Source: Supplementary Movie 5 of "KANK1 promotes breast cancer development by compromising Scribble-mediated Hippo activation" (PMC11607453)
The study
The authors ask what KANK1, a protein of integrin focal adhesions, does in breast cancer, and whether it acts through the Hippo pathway and its transcriptional co-activator TAZ. They use mice, tumoroids and the human breast cancer cell line MCF7.

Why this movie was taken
It is one of a set of three MCF7 tumoroid movies (KANK1 wild type, KANK1 knockout, and knockout plus mutant TAZ). Here KANK1 was knocked out with CRISPR/Cas9, and the cells carry a doxycycline-inducible, HA-tagged TAZ(SSAA), in which serines 89 and 311, the sites targeted by the LATS kinase, are replaced by alanine so that they cannot be phosphorylated. Clusters of cells were embedded in basement membrane matrix and filmed on an inverted microscope for 5 days. Single panel, greyscale transmitted-light view with no fluorescent marker. The printed clock runs from 0 to 120 hr; the file has 61 frames, so about 2 h per frame (the methods give hourly acquisition). No scale is given.

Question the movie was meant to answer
How does the size of a KANK1-knockout tumoroid expressing TAZ(SSAA) behave over 5 days, for comparison with wild-type and knockout tumoroids?

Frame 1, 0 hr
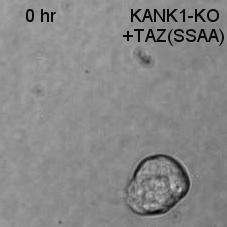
This is a small, cohesive cluster of MCF7 breast cancer cells embedded in basement membrane matrix. In MCF7 cells generally, E-cadherin junctions hold neighbours together, while integrins on the outer cells grip laminin and collagen IV. KANK1 normally binds talin at integrin adhesions and links them to cortical microtubule complexes; these cells lack it. Downstream, the Hippo kinase LATS normally restrains TAZ: phosphorylation at serine 89 promotes 14-3-3 binding and retention in the cytoplasm, and at serine 311 primes TAZ for degradation. TAZ(SSAA) should escape both controls, enter the nucleus and drive TEAD-dependent growth genes. If KANK1 loss alters growth by changing TAZ phosphorylation, this mutant should override the effect, and tumoroid size over five days is the readout.

At 0 hr the cluster is compact and apparently solid, with no clear lumen. Its smooth, rounded outline suggests that adhesion and cortical tension are pulling the cells together, although one flank bulges, probably where one or a few cells are less fully incorporated. No protrusions or invading strands enter the matrix, which is otherwise nearly empty around it. Individual cell borders cannot be resolved, so cell number is uncertain, and transmitted light cannot show whether TAZ(SSAA) is expressed or nuclear yet.

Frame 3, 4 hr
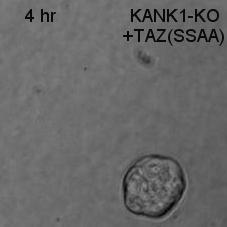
The cluster is rounding up by rearranging its cells, with little sign of growth yet. The bulging flank is drawn into a continuous contour by 2 hr, and at 4 hr only a shallow indentation remains on that side, while the overall diameter hardly changes. The loosely incorporated cells have probably expanded their cadherin contacts with neighbours while actomyosin tension rounded the cluster's surface. Cluster rotation could instead have carried the bulge out of profile.

The internal pattern differs at each time point, and a few curved lines, probably cell borders, now show inside. The cells may be exchanging places or the whole cluster may be turning, as other mammary epithelial clusters do in basement membrane matrix, but 2 h steps and possible focus shifts prevent a choice. No division is identifiable, and four hours is short relative to the usual MCF7 cell cycle of a day or more, so this early reshaping says little about TAZ(SSAA)-driven proliferation.

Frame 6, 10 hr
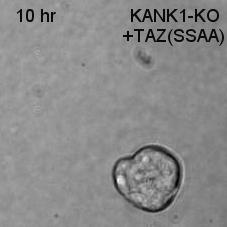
The cluster is still remodelling its surface, and a lobe one or a few cells wide now stands out from one flank. The outline is first drawn out along one axis at 6 hr and then roughly at right angles to it at 8 hr. A rounded structure appears at the flank at 8 hr, and by 10 hr the lobe there is set off by a sharp cleft and an inner curved line, probably a cell border. The lobe stays joined to the cluster, so its cadherin contacts probably hold while local cortical tension changes. A cell rounding up for mitosis is possible, but no division is visible. The bright body inside could be a vacuole or an enclosed dying cell.

The lobe's appearance weakens my earlier reading of steady rounding: bulges come and go, through cell rearrangement or whole-cluster turning. The projected area is slightly larger, but turning an irregular cluster could account for that, so TAZ(SSAA)-driven growth is not yet established.

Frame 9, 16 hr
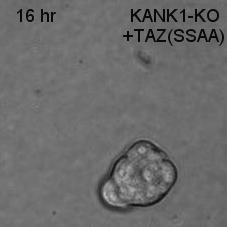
The cluster keeps reshaping without coming apart, and its surface cells become more distinct. The 10 hr lobe is drawn into a blunt corner by 12 hr. A notch then deepens on the same side by 14 hr, and at 16 hr a rounded lobe about one cell wide projects there, while smaller clefts scallop the opposite flanks. This may be the same cell carried round the cluster, though 2 h steps do not let me trace it.

Surface cells are probably shortening their contacts with neighbours, as cortical tension locally outweighs cadherin adhesion, then spreading them again. Mitotic rounding or the start of extrusion could also make such a lobe, but no division or detachment is visible. Several rounded structures inside may be nuclei or vacuoles.

No strand invades the matrix. Projected area is now roughly 15% above 10 hr and about a third above the start, so enlargement is beginning to show. The projecting lobe contributes, and turning or spreading could too, so this does not yet establish TAZ(SSAA)-driven growth.

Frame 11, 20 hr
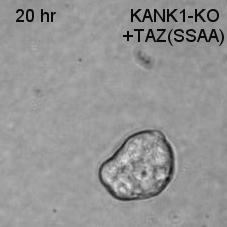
The surface cells are re-merging into a continuous contour, a compaction step that reverses the scalloping seen at 16 hr. The projecting lobe is broader and its clefts shallower by 18 hr. By 20 hr the notches have gone, leaving a blunt corner beside a gently concave flank. The lobe cell has therefore not been shed, which weakens the extrusion reading. Its neighbours probably re-spread their cadherin contacts while tension along the outer cortex evened out the surface.

From 16 to 18 hr the lobe and a small bright body near the opposite end appear to shift round the cluster in the same sense, and the lobe continues that way to 20 hr. This favours modest turning of the whole cluster over cells simply swapping places, although I lose the bright body by 20 hr.

A pale rounded area with a dark central spot could be a nucleus with its nucleolus, or a vacuole. Projected area is nearly unchanged since 16 hr, holding at about a third above the start even as the lobe merges, so the earlier gain was not just the lobe. No division is identifiable, and TAZ(SSAA) cannot yet be credited.

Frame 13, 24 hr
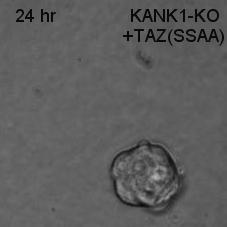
The cluster has pulled in its long axis and become rounder while sliding within the matrix by about a fifth of its own width, judged against small specks embedded in the matrix. This step runs back against the previous one: the matrix itself drifts slowly over the first day, and relative to it the cluster has gained almost no net distance since 0 hr. The blunt corner seen at 20 hr is gone by 22 hr. Thin, blurred cell edges then show beyond the sharp outline, persisting along one flank at 24 hr. These are probably surface cells at another depth, so the cluster may have tumbled or thickened rather than simply contracted. Outer cells probably pull through integrins on matrix ligands, but back-and-forth shifts like this could also come from tumbling.

By 24 hr, clefts again separate broad lobes and a small bulge, much smaller than a cell, protrudes at the surface, perhaps a bleb or the edge of an out-of-plane cell. A tiny body beside the opposite flank since 22 hr could be shed cell material or matrix debris.

I see no division or invading strand. Projected area is similar to 20 hr, still about a third above the start, and cells stacking in depth could hide added volume.

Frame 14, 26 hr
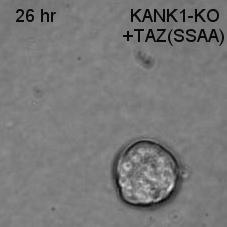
The cluster has compacted again, and its surface cells now share an almost continuous, rounded contour. The broad clefts of 24 hr are gone, leaving only a shallow indentation on one flank and a small nick at the base. Cells have probably re-spread their cadherin contacts while cortical actomyosin evened out the surface, so the lobing remains reversible without KANK1. The small surface bulge has also disappeared, which fits either a retracted bleb or a cell edge turned out of profile.

The blurred outer edge now lies along the opposite flank and the internal pattern is entirely different, consistent with tumbling, although a focus change could contribute. Small rounded bodies, one ring-like, now stand out near the periphery and are probably vesicles, vacuoles or lipid droplets. The tiny body outside the cluster remains close by, neither clearly attached nor incorporated.

Projected area is similar or slightly smaller than at 24 hr, and no division is identifiable. Even in this compact state it is at least about a fifth above the start, so a day in the cluster has enlarged modestly, though nothing here ties that to TAZ(SSAA).

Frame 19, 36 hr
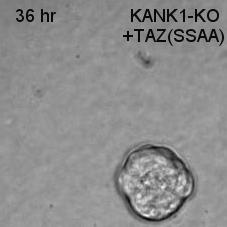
The cluster now covers more area than at any earlier point I have described, extending the first day's modest gain to about 1.5 times the starting area. At 36 hr its area is roughly a fifth larger than at 26 hr, and its diameter about a tenth larger. Most of that gain appears within 2 h, by 28 hr, and then persists despite continued reshaping. So rapid a step is better explained by cells spreading from the compact 26 hr state, or by tumbling, than by division. Persistence is compatible with added cell mass, which TAZ(SSAA) could promote, but no division is identifiable.

Surface cells meanwhile keep remodelling: a small lobe protrudes at 32 hr, the outline becomes angular by 34 hr, and broad lobes with a cleft return at 36 hr. From 30 hr the cluster also moves by about a quarter of its width, probably through integrin-based traction or tumbling, while specks in the matrix shift only slightly and the other way.

The tiny outside body shifts along the flank by 30 hr, suggesting a tether to the cluster or drag through matrix. It is lost at 32 hr where the lobe appears, so it may have been covered or engulfed.

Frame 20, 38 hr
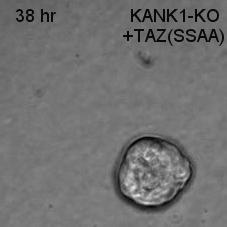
The cluster is compacting its surface again while moving through the matrix. It has shifted by roughly an eighth of its width since 36 hr, while specks in the matrix stay almost still, so its outer cells are probably pulling on matrix ligands through integrins even without KANK1. On one flank the cleft has closed into a smooth contour, as expected if neighbours re-spread their cadherin contacts under cortical tension. The opposite lobe persists as a blunt corner, with short curved lines, probably cell borders or membrane folds, beside its shallower cleft. That lobe keeps its side of the cluster, so this step looks more like translation with local remodelling than a large turn.

The faint ring left clear behind the moving cluster is not shed material: it has sat at the same spot since 0 hr while the matrix drifted past it, so it is probably dirt in the light path. The tiny outside body is still not visible, so engulfment or covering remains open.

Projected area is about the same as at 36 hr, still above the 26 hr state. No division is identifiable, so the enlargement persists without clear new growth.

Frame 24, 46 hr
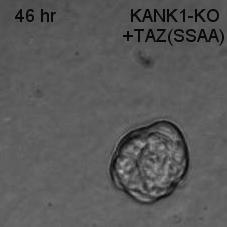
The cluster is loosening and re-packing its cells, now with a further gain in area. The 38 hr lobe is gone by 40 hr, when the whole outline turns angular. The surface rounds up at 42 hr, then elongates towards a broad new shoulder by 46 hr. Cortical tension and cadherin contacts probably keep shifting in balance, and the cluster drifts, then partly doubles back, as expected of weakly directed traction or tumbling.

At 46 hr curved lines separate crescent-like outer cells from a rounded, granular inner region. These are probably cell borders or overlapping cells, since nothing clear enough to be a lumen appears.

A tiny body sits outside the former lobe's flank from 40 to 44 hr, perhaps shed material or the earlier outside body re-exposed, which would argue against engulfment.

Projected area is perhaps 10–15% above 38 hr, though it dips at 42 hr, and is now about 1.7 times the starting value. That fits TAZ(SSAA)-supported growth, but spreading or tumbling could explain part of the latest gain, and no division is identifiable.

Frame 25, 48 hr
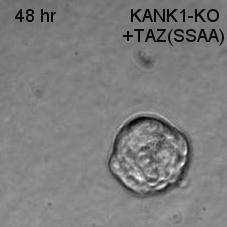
The cluster is rounding up again at two days, exchanging the broad 46 hr shoulder for a smooth dome while a small lobe, probably one surface cell, bulges from a neighbouring flank. Cortical tension has probably pulled the shoulder in as cells re-spread their cadherin contacts, although tumbling could instead have turned it out of profile. The crescent-like outer cells of 46 hr are no longer recognisable. Overlapping curved borders now lie along the rear flank, so cells have moved or another depth is in focus.

The whole cluster has shifted by nearly a tenth of its width toward the dome, while distant debris stays almost still, consistent with integrin traction. A tiny body at the trailing flank, faintly visible at 46 hr, hardly moves and becomes more exposed as the cluster withdraws. It is probably lodged in the matrix rather than newly shed.

Projected area is essentially unchanged, so the modest gain persists. No division or clear lumen is visible, leaving TAZ(SSAA)-driven growth plausible but undemonstrated.

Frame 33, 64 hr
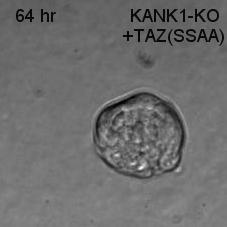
The cluster now shows the most convincing growth so far. Projected area rises by roughly a fifth between 48 and 64 hr, in small steps that largely hold while its shape keeps changing, and is now about twice its starting value. Tumbling or spreading alone would more readily make the area fluctuate, so added cells or cell enlargement is likelier. TAZ(SSAA) could support either through TEAD targets, but I cannot identify a division, and attribution needs the knockout comparison.

Surface cells bulge into caps by 50–54 hr, and by 56 hr clefts separate several cell-sized lobes. Two ring-like structures with dark centres are probably nuclei or vacuoles. Much of this lobing is smoothed within 2 h, so cells probably re-spread cadherin contacts under cortical tension. The cluster then travels, reaching about a quarter of its width by 62 hr relative to specks in the matrix, mostly after 56 hr, probably by integrin traction.

A tiny body stays at the trailing corner from 58 hr. If it is the 48 hr body, it has moved with the cluster, so my matrix-lodged reading weakens.

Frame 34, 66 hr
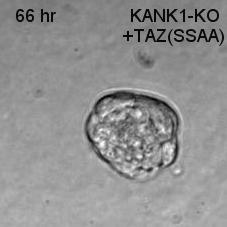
The cluster is lobing again while it slides away from the tiny body at its trailing corner. The apex of 64 hr has flattened into a broad dome, and notches now part surface cells on two flanks. The cell at the trailing corner, only partly outlined before, is now enclosed by sharp borders and a cleft. Another elongated cell or overlapping fold lies beneath the dome's edge. Cortical tension has probably rounded these cells against their cadherin contacts, although tumbling or a focus change could also have brought their borders into view. A pale, thin-edged lobe at the base is probably a cell at another depth.

The cluster has moved by a little under a tenth of its width while debris stays still, consistent with integrin traction. The tiny body lags behind, opening a visible gap, so it is at most loosely tethered, which swings the evidence back towards matrix lodging.

Projected area is similar, so the gain at 64 hr holds. No division is identifiable.

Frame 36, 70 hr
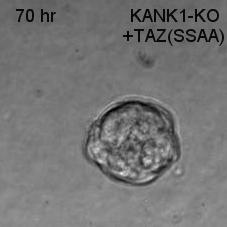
The cluster has compacted again, then drifted back towards the tiny body it had been leaving. By 68 hr its notches are mostly smoothed and the sharply bordered corner cell of 66 hr is no longer distinct; only a thin, overlapping edge remains on that side. Surface cells have probably re-spread their cadherin contacts under cortical tension, although tumbling could have turned that cell out of profile.

At 70 hr, crescent-like edges wrap both flanks and the base around a rounded inner mass. These are probably surface cells flattened over their neighbours or cells overlapping at another depth; the darker centre is not a convincing lumen.

Most of the reversal comes after 68 hr, suggesting weakly directed integrin traction or tumbling rather than persistent migration. The tiny body holds its place relative to debris throughout, further supporting matrix lodging.

Projected area dips slightly at 68 hr and recovers by 70 hr, so the earlier gain holds without clear new growth. No division is identifiable.

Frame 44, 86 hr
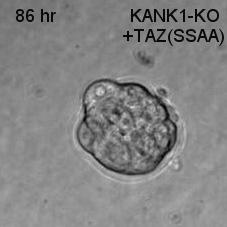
The cluster is cycling between packed and lobed states again, and one surface cell, probably, swings outward without being shed. Its cells spread with overlapping edges by 76 hr, compact by 78 hr, then bulge a rounded lobe from one corner at 80 hr. At 82 hr that lobe stands almost wholly clear of the cluster as a pale, rounded cell on a broad base, with a smaller lobe beside it. It is drawn back into a broader cap by 84 hr and a blunt, firmly joined lobe at 86 hr, when clefts also outline cells on both flanks. Cortical tension probably rounds these cells while cadherin contacts hold. A ring with a central dot inside the lobe at 80 and 82 hr is probably an intact nucleus with its nucleolus, which would argue against mitotic rounding, though a vacuole is possible.

Small dark bodies collect along one flank from 76 hr, two by 86 hr, perhaps shed cell fragments or exposed matrix debris.

The cluster drifts by about a fifth of its width, mostly after 80 hr, probably through integrin traction. Projected area is roughly a fifth above 70 hr and about 2.4 times the starting value, more than its earlier shape fluctuations, so the enlargement is continuing. No division is identifiable.

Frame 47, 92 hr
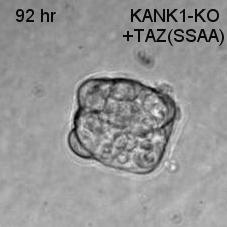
The cluster goes through another quick cycle of packing and lobing, and by 92 hr it shows its multicellular make-up more clearly. At 88 hr the corner lobe and a neighbouring lobe are still set apart by a cleft. By 90 hr both have merged into a broad, rounded contour, probably as cells spread their cadherin contacts. Two hours later the outline is squarer and curved borders partition the upper side into cell-sized compartments. Rounded profiles crowd the opposite half, probably nuclei, small cells or vacuoles, and no single lumen is apparent.

A smooth, clear cap now protrudes near the site of the earlier side lobe. It could be a bleb or the exposed edge of a surface cell, and it is still attached.

Drift is slight, and the small outside bodies largely hold their places. Projected area is about a tenth above 86 hr at 90 hr and holds there at 92 hr, about 2.7 times the starting value. Spreading or tumbling may explain part of so quick a step. The adjacent compartments need not be daughter cells, since I see no division, but continued growth, possibly TAZ(SSAA)-supported, is plausible.

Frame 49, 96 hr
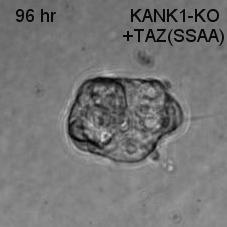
The cluster runs through another loosening and re-packing cycle, while a new lobe persists on the flank opposite the clear cap. By 94 hr the cap is a broader, cell-sized lobe and deep clefts scallop the outline. At 96 hr that side is smooth, with only a thin overlapping edge left, so a surface cell now fits better than a bleb. Its neighbours probably re-spread their cadherin contacts. A rounded profile with a dark centre near it at 94 hr is probably a nucleus with its nucleolus.

The new lobe, rounded at 94 hr, is broader and more firmly joined at 96 hr. A fine straight line, barely hinted at before, now runs from near its tip into the matrix. This could be a thin protrusion, or matrix pulled taut by integrin traction; it is not an invading strand of cells.

A sharp inner border now separates a dense cell group from paler neighbours, probably overlapping at different depths. Projected area is little changed and no division is identifiable, so this is remodelling rather than demonstrable growth.

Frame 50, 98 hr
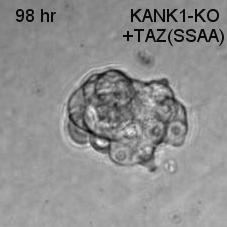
The cluster has loosened abruptly, its surface cells rounding into separate lobes within 2 h of the smoother 96 hr contour. Cortical tension has probably outweighed cadherin adhesion along their outer borders, though tumbling or a focus change may also have exposed them. Three lobes on the lower and far flanks now show ring-like profiles with dark centres, probably intact nuclei with nucleoli. That would place those cells in interphase, so their rounding is more likely remodelling than mitosis. A small, bright, strongly refracting body at the base could be a rounding or dying cell, or a vacuole.

The fine line beyond the far lobe is no longer visible, so it was either a transient protrusion or matrix fibre that slackened. Two small dark bodies now cap pointed surface corners, and the lower one has moved outward while nearby debris stayed put. They are therefore probably attached to the cells, against my matrix-debris alternative at 86 hr.

Deep clefts offset the wider span, so area gives no clear evidence of growth, and no division is identifiable.

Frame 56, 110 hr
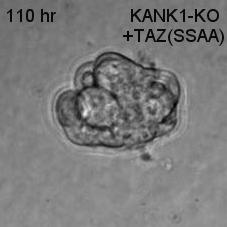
The cluster goes through another packing and lobing cycle while sliding away from its basal side. Most of the lower lobes of 98 hr are drawn in by 100 hr. After 104 hr two broad halves meet at a notch, and by 108 hr several cell-sized caps bulge, two on the leading flank. By 110 hr these are partly re-merged, probably as cadherin contacts re-spread against cortical tension. A large rounded profile with a sharp border has appeared beside them, perhaps a cell group overlapping at another depth.

The cluster drifts by roughly 15% of its width, mostly after 104 hr, probably through integrin traction: in the same hours, specks and texture in the surrounding matrix shift slightly inward, towards the cluster, as expected if it pulls on the gel. The lower dark body is first drawn inward, then left behind across a small gap from 106 hr, so its attachment was loose; the upper one keeps moving with the cluster.

The bright basal body of 98 hr is no longer recognisable by 100 hr, so nothing confirms a dying cell. Projected area is perhaps a tenth larger, partly from bulging caps, and close to three times its starting value. No division is identifiable, so TAZ(SSAA)-supported growth fits but is not shown directly.

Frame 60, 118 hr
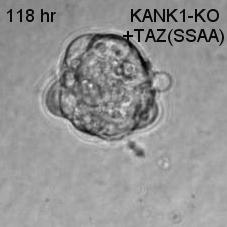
The cluster rounds up from its elongated 110 hr form while still migrating, and a clear sphere swells at one flank. At 112 hr a surface cell bulges as a discrete knob, probably under cortical tension, but by 114 hr it is absorbed or turned out of profile. The large rounded profile has also gone, and no daughter cells appear. By 118 hr smooth caps bulge again on three flanks.

The sphere is first seen at 114 hr beside the upper dark body, and by 118 hr it is larger, smooth and nearly featureless, touching the cluster. It is probably a fluid-filled bleb or the swollen membrane of a dying cell; an extruded whole cell is possible but should look more granular.

The cluster advances by about 15–20% of its width. The dark body left behind elongates toward it, and nearby specks shift slightly the same way, consistent with integrin traction straining the matrix. Projected area is essentially unchanged over these 8 h, holding at close to three times its starting value.

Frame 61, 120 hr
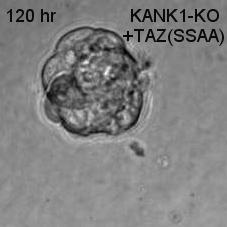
The cluster ends the movie lobed and still migrating, advancing by roughly a tenth of its width in 2 h, probably through integrin traction, while nearby specks stay almost still. Two broad, pale caps now bulge on the leading side, whereas the lower trailing lobe has been drawn in or turned from profile. Between the caps and the lower flank, a dark, sharply bordered wedge is probably a cell overlapping at another depth; a condensing, dying cell is possible.

The clear sphere is gone, leaving an irregular, granular patch at that flank. Its rapid loss fits a bleb that collapsed or retracted better than an extruded whole cell, though defocus could hide it. The upper dark body stays in place as the cluster withdraws, so its attachment was also loose.

Projected area is similar or slightly smaller than at 118 hr. Across five days it has nearly tripled, a substantial and sustained enlargement through unseen divisions, cell growth or both. Crediting TAZ(SSAA) requires the knockout and wild-type movies.

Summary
MCF7 cells form a cohesive cluster, with cadherins probably holding neighbours together and integrins gripping the matrix. TAZ(SSAA) cannot be phosphorylated at two LATS sites, so it should keep driving TEAD growth genes despite KANK1 loss, though this movie shows neither TAZ nor its activity.

The cluster starts compact and rounded and is about a third larger in area at 24 hr. It keeps enlarging until about 92–110 hr, then holds at nearly three times its starting area and is multilobed at 120 hr. Throughout, surface cells bulge and re-merge within hours, probably as cortical tension and adhesion shift in balance.

The cluster also crosses the matrix. Over the first day the whole matrix drifts in the field and the cluster gains almost no net distance relative to it, only shifting back and forth. After 48 hr it travels about 0.8 of its final width past matrix specks, and from about 88 hr the surrounding matrix is drawn slightly inward, so active traction is well supported. I saw no clear division, lumen or invading strand.

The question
This tumoroid grows strongly. Diameter rises about 1.7-fold and projected area about 2.9-fold between 0 and 120 hr: roughly 1.35-fold at 24 hr, 1.7-fold at 48 hr, 2.2-fold at 72 hr and 2.7-fold at 92 hr, with little change after 110 hr. If the cluster stayed roughly spherical, volume rose about fivefold, but depth is unseen, so flattening could inflate this. Sustained enlargement points to proliferation, cell growth or both.

In the companion movies the wild-type tumoroid's area rises about 1.7-fold and the knockout's about 1.6-fold, and both stay rounder and smoother. So this tumoroid outgrew both, as expected if unphosphorylatable TAZ overrides any growth limit set by KANK1 loss and more. There is one tumoroid per genotype, starting sizes differ, and a no-doxycycline control is missing, so the movies suggest but do not prove that TAZ(SSAA) is the cause. The two controls differ too little in fold growth here to show an effect of KANK1 loss.

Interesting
First, the whole cluster migrates, by about 0.85 of its final width relative to the matrix over five days, against under a tenth for the wild-type tumoroid and nearly half for the knockout. Late inward movement of the matrix, not seen to this extent in the other two, suggests stronger pulling. TAZ could promote this, but the cluster is also larger. I am fairly sure of the movement, not its cause. Track embedded beads in all genotypes, with and without doxycycline, and block β1 integrin.

Second, surface cells cycle between lobed and smooth states, as at 82–84 hr, 96–98 hr and 108–110 hr, and the late lobes are deeper than anything in the companion movies. This may reflect fluctuating cortical tension against cadherin adhesion, perhaps weakened by active TAZ. I am confident of the shape changes, but tumbling contributes to an unknown degree. Image membrane, E-cadherin and myosin in 3D, then inhibit ROCK.

Third, a clear sphere swells at 114–118 hr and is gone by 120 hr, when a dark wedge lies within the cluster. These could be a bleb and an overlapping or dying cell; confidence is low and a link is speculative. Use a caspase reporter, a membrane-integrity dye and faster confocal stacks.

